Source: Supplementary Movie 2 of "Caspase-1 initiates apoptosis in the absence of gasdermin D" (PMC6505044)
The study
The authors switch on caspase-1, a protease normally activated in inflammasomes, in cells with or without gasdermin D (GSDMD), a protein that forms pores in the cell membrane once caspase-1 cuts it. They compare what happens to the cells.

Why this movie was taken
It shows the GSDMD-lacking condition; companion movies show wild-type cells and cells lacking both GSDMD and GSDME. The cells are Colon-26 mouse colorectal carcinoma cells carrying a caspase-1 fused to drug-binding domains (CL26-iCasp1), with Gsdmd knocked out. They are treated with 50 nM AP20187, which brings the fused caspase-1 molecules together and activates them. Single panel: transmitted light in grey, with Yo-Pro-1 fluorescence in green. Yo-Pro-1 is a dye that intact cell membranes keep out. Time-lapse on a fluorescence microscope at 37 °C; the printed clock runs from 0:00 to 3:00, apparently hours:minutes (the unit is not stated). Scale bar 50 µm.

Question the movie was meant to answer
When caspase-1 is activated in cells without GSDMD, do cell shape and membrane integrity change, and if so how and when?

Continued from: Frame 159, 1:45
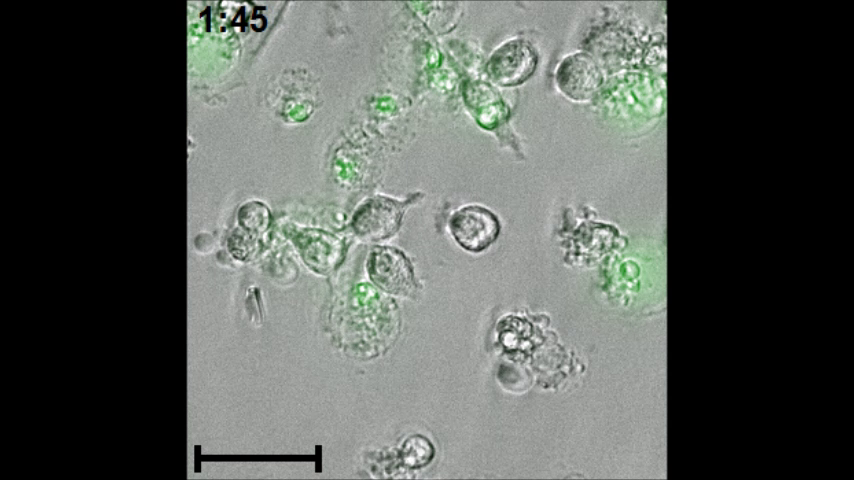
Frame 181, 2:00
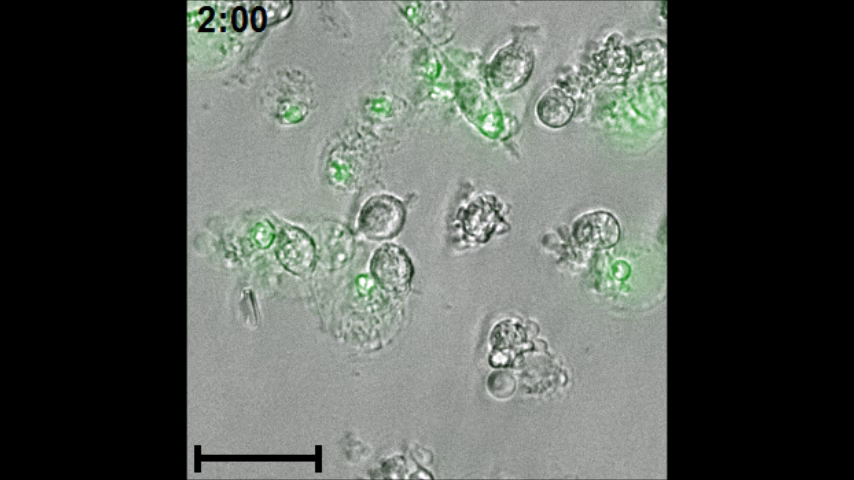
The isolated round cell at the centre, smooth until 1:55, shrinks and becomes covered in blebs by 2:00 while still excluding Yo-Pro-1, so even late responders enter contraction within minutes. The smooth round cell of the upper chain does the same by 1:50, then settles into a dye-free sphere beside a string of small bodies, as does the cell beside the ghost near the ragged patch, whose lobes draw into one larger oval. This repeated blebbing, then smoothing, fits a burst of actomyosin contraction that subsides before permeabilisation. The upper chain's largest cell stays densely lobed, still in that burst.

The left-hand round cell completes the sequence: its sphere takes up faint dye at 1:55 and clear dye by 2:00, 35 to 40 minutes after blebbing, while its granular part collapses. The rounded body at the triangular cluster's tail keeps its dye, making real barrier loss more likely.

The central neighbours withdraw their processes and round without blebbing, perhaps early detachment, though similar rounding reversed before.

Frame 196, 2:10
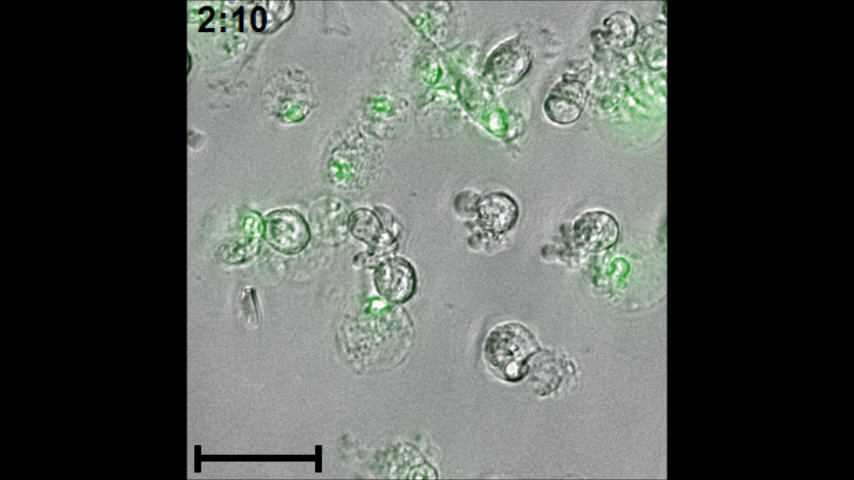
Late rounding proves to be an early step of death in one of the central cells. Of the two neighbours that had rounded without blebbing at 2:00, one splits into several lobes by 2:05 and gains small vesicles by 2:10. The other draws into a tighter sphere with no blebs, so its commitment is unproven. The isolated central cell moves from fine blebbing to one main sphere with larger, pale blebs within ten minutes, again suggesting a short burst of contraction that then eases. All three still exclude Yo-Pro-1.

The lobed cell with the pale, ragged structure attached draws most of its lobes into one smooth, wider body, with the refractile body lying at or over its edge. Those lobes were therefore probably still connected; relaxation of the cortex and perhaps water entry could reopen the cell this way, without detectable dye.

At the lower edge of the field, the former thin-tailed spindle, a dense, lobed body until 2:05, turns pale and granular and takes up faint dye by 2:10, as its barrier fails about 40 minutes after it contracted. The triangular cluster's pointed upper cell remains intact.

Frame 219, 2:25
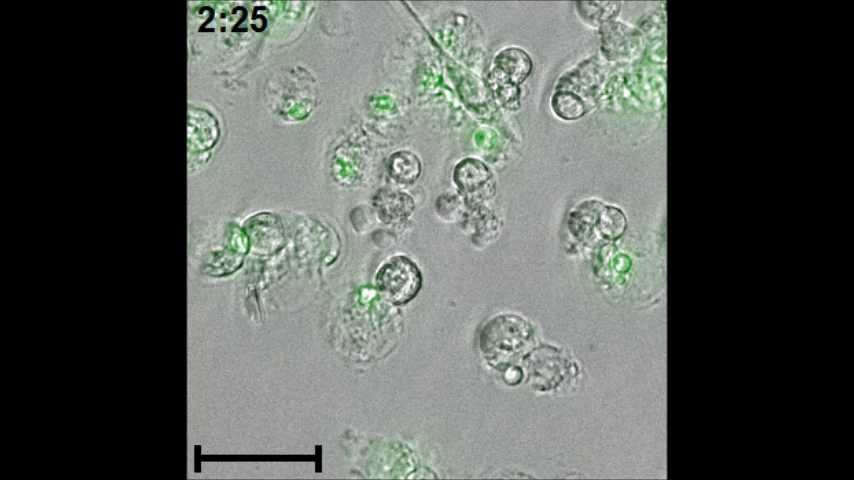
The last clearly spread cell nearby, the triangular cluster's pointed upper cell, now enters the death programme: still adherent and elongated at 2:15, it contracts into a blebbing body by 2:20 and sorts into a smooth sphere and lobes by 2:25, excluding Yo-Pro-1. Its late motility therefore did not signal resistance. Below it, the cluster's dye-positive body moves off the end of the tapered cell, whose tail is lost. The tapered outline itself stays sharp, so the two probably belong to different cells, and the dye marks only one of them clearly.

The isolated central cell and its split neighbour each form a dense sphere, a granular body and paler blebs, all dye-free. The left-hand round cell made a similar arrangement before staining, so it probably precedes permeabilisation. The unsplit central neighbour remains a smooth sphere.

The smooth cell wedged between dye-positive ghosts turns pale and low in contrast between 2:20 and 2:25 without clear dye of its own, fitting rapid water entry; it had rounded without visible blebbing. The refractile body stands clear of its cell, and that cell also pales by 2:25 while still excluding dye.

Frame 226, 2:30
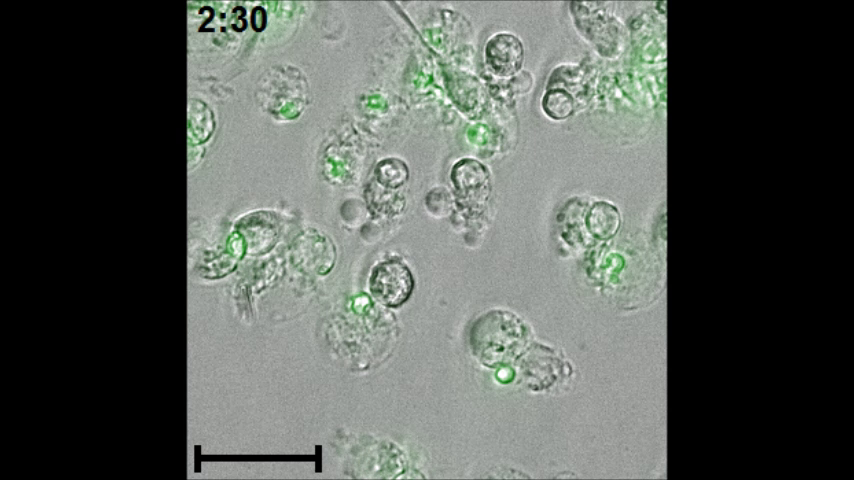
The lobed cell with the refractile body beside it now loses its membrane barrier, about 55 minutes after it became knotted, among the longest lags seen here. Yo-Pro-1, absent at 2:25, clearly marks the refractile body by 2:30, while the main cell, already paler, gains only a faint haze. The strong local signal suggests that the body holds condensed chromatin, so it is probably a nucleus-containing fragment. Because the larger body still has a firm outline, dye entry here precedes visible collapse, as expected if pores form before final rupture.

The cell beside the large ghost near the ragged patch, which blebbed at 1:45, follows in the same five minutes: its dense lobed part collapses to sparse granules, its sphere widens and pales, and both gain faint dye, a lag of about 45 minutes.

Other dying cells keep reorganising without clear dye. The triangular cluster's former pointed cell gathers into one dense sphere, leaving granular material and a pale bleb. The isolated central cell and its split neighbour keep the same arrangement and still exclude dye, so this sorted state can last several minutes before any permeabilisation.

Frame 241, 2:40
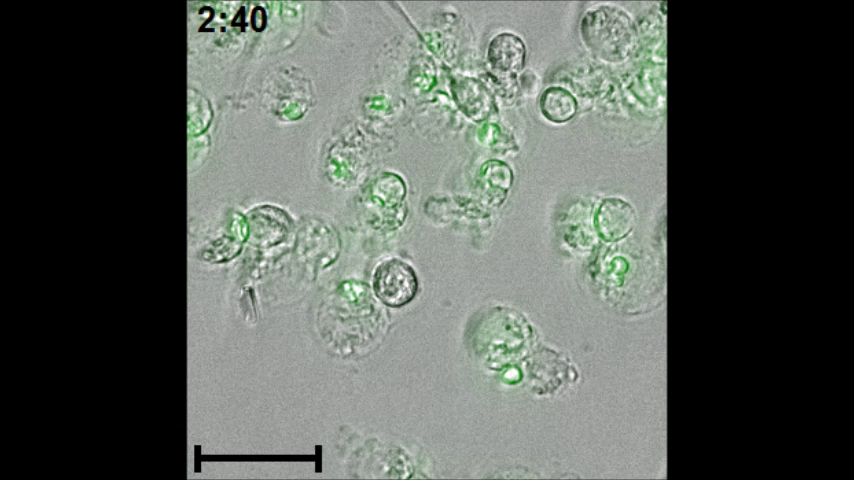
The isolated central cell and its split neighbour now lose their membrane barrier, 30 to 40 minutes after blebbing, confirming that the sorted state of sphere, granular body and pale blebs precedes permeabilisation. Both gain faint Yo-Pro-1 by 2:35 while their blebs are still visible; by 2:40 both stain clearly, and their blebs fade or collapse. That order suggests pores open first and soluble contents leak afterwards, with caspase-3-cleaved GSDME still the plausible but unshown route.

The cell with the dye-bright refractile body gains more signal in its main body, so its haze at 2:30 was genuine barrier loss, and its edge starts to loosen. The sorted cell beside the large ghost also gains dye, most visibly in its granular part, while its sphere widens from about 12 µm at 2:25 to 18 µm, as if water is entering an envelope that still holds together.

Beside the upper ghosts, the joined bodies left by the upper chain's largest cell merge and swell into one pale, round body by 2:35 without clear dye, an hour after that cell first blebbed. Water entry again seems to precede dye entry. The unsplit central neighbour remains a smooth, dye-free sphere.

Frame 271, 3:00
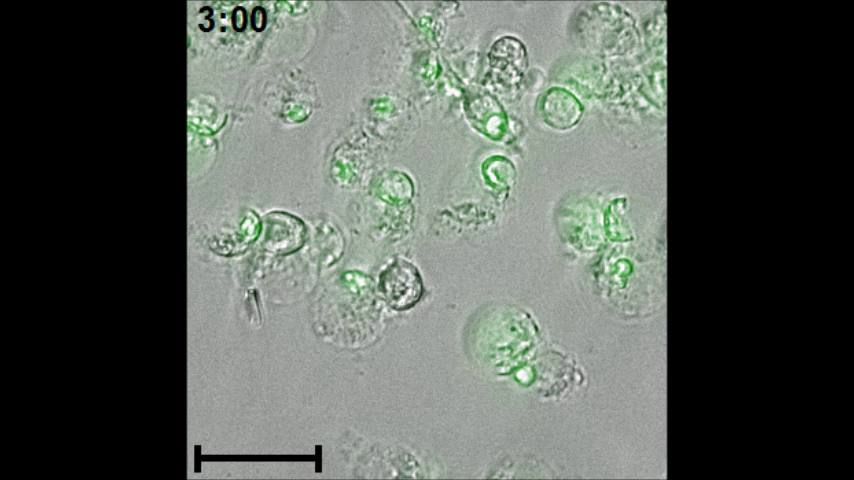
Permeabilised cells are now rupturing as well as staining. In the sorted cell beside the large ghost, the sphere that was widening at 2:40 opens along one side by 2:45 and collapses into a jagged, dye-positive shell, as if an envelope tore after swelling. The cell with the dye-bright refractile body loses its firm outline while Yo-Pro-1 spreads through it. The large pale body left by the upper chain's largest cell turns granular with at most a faint trace of dye, about 85 minutes after blebbing, again fitting swelling before obvious staining.

The smooth sphere beside the upper chain, faint at 2:40, gains dye steadily and widens. It is the cell that blebbed by 1:50, so its lag was 50 to 55 minutes. The unsplit central neighbour roughens at its edge but still excludes dye, as does the triangular cluster's former pointed cell, contracted for 40 minutes.

Without GSDMD, caspase-1 activation therefore still kills most cells here: contraction and blebbing usually come first, then swelling, dye entry and lysis. GSDME remains a plausible late pore, though nothing in these frames reports it.

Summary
AP20187 pairs the fused caspase-1 molecules, which activate each other. Without GSDMD, the cells lack the direct route from this protease to a membrane pore, yet most still die. They first behave normally, spreading and retracting with Yo-Pro-1 excluded. From 0:15, individual cells shrink, round and bleb, probably because apoptotic caspases raise actomyosin contraction and loosen adhesion. Blebs often then coalesce into smoother bodies, and several cells swell and turn pale. Yo-Pro-1 first enters clearly at 0:40, about 25 minutes after the first blebbing, and firm outlines give way to granular ghosts from 0:45. In the cells that could be followed, the lag from blebbing to dye runs from about 20 to 55 minutes, typically 35 to 40. Even cells that blebbed together at 0:15 stained 25 to 55 minutes later, and one large cell shows hardly any dye after 85 minutes.

Recruitment is staggered: the thin-tailed spindle contracts at 1:30, the isolated central cell at 2:00 and the triangular cluster's pointed cell at 2:20. By 3:00 most cells are dye-positive or collapsed, but a few, including the unsplit central neighbour, still exclude dye. The sequence resembles apoptosis followed by secondary necrosis.

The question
Yes: both shape and membrane integrity change, usually in that order. Cells with intact membranes at 0:00 contract and bleb from 0:15; knots and lobes are visible without dye at 0:30. Permeabilisation begins at 0:35 to 0:40, is established in several cells by 1:10, and reaches most by 3:00. The 2:00 frame shows blebbing, dye-free cells beside dye-positive ghosts.

The companion movies place this between two extremes. Wild-type cells swell and most are stained by 0:10, without a prolonged blebbing phase. Cells lacking both GSDMD and GSDME also bleb from about 0:15 and shed many small bodies, but no new cell stains by 3:00. Blebbing therefore needs neither gasdermin, whereas the delayed dye entry here depends on GSDME in this comparison. Macrophages differ: there caspase-1 cleaves Bid and caspase-3 drives lysis without GSDMD, but losing GSDME gives no extra protection [PMC7190276]. Each movie shows one small field and none is untreated; Bid, caspase-3 and GSDME are not visualised. The clock is also assumed to be hours:minutes from treatment.

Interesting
*Abrupt collapse after variable delay.* Onset spans about two hours, but each collapse takes minutes. This could reflect differing iCasp1 levels or mitochondrial thresholds. The second delay, from blebbing to dye, varies too, perhaps with GSDME supply or membrane repair. I am confident of the asynchrony, not its cause. Image caspase-3 activity and mitochondrial potential in cells with measured iCasp1, with Bid knockout.

*Swelling before detectable dye.* Several cells pale and broaden first, suggesting ion and water entry through small or few pores, or failed ion pumping. Confidence is moderate, because weak Yo-Pro-1 may go undetected. Measure cell volume, calcium and entry of differently sized dyes, with osmoprotectants and Gsdme knockout.

*Swelling, dye-positive spheres.* Late cells sort into a sphere and a granular body; the sphere then stains, and some widen, one from about 12 to 18 µm before it opens into a jagged shell. The bright rims are largely a display effect, because the overlay looks stronger over dark edges; allowing for that, dye fills most of each sphere. Whether a sphere is a cell body, a nucleus or a fragment is unknown, so the shell could be torn plasma membrane or nuclear envelope. Test this with histone, lamin and membrane markers.

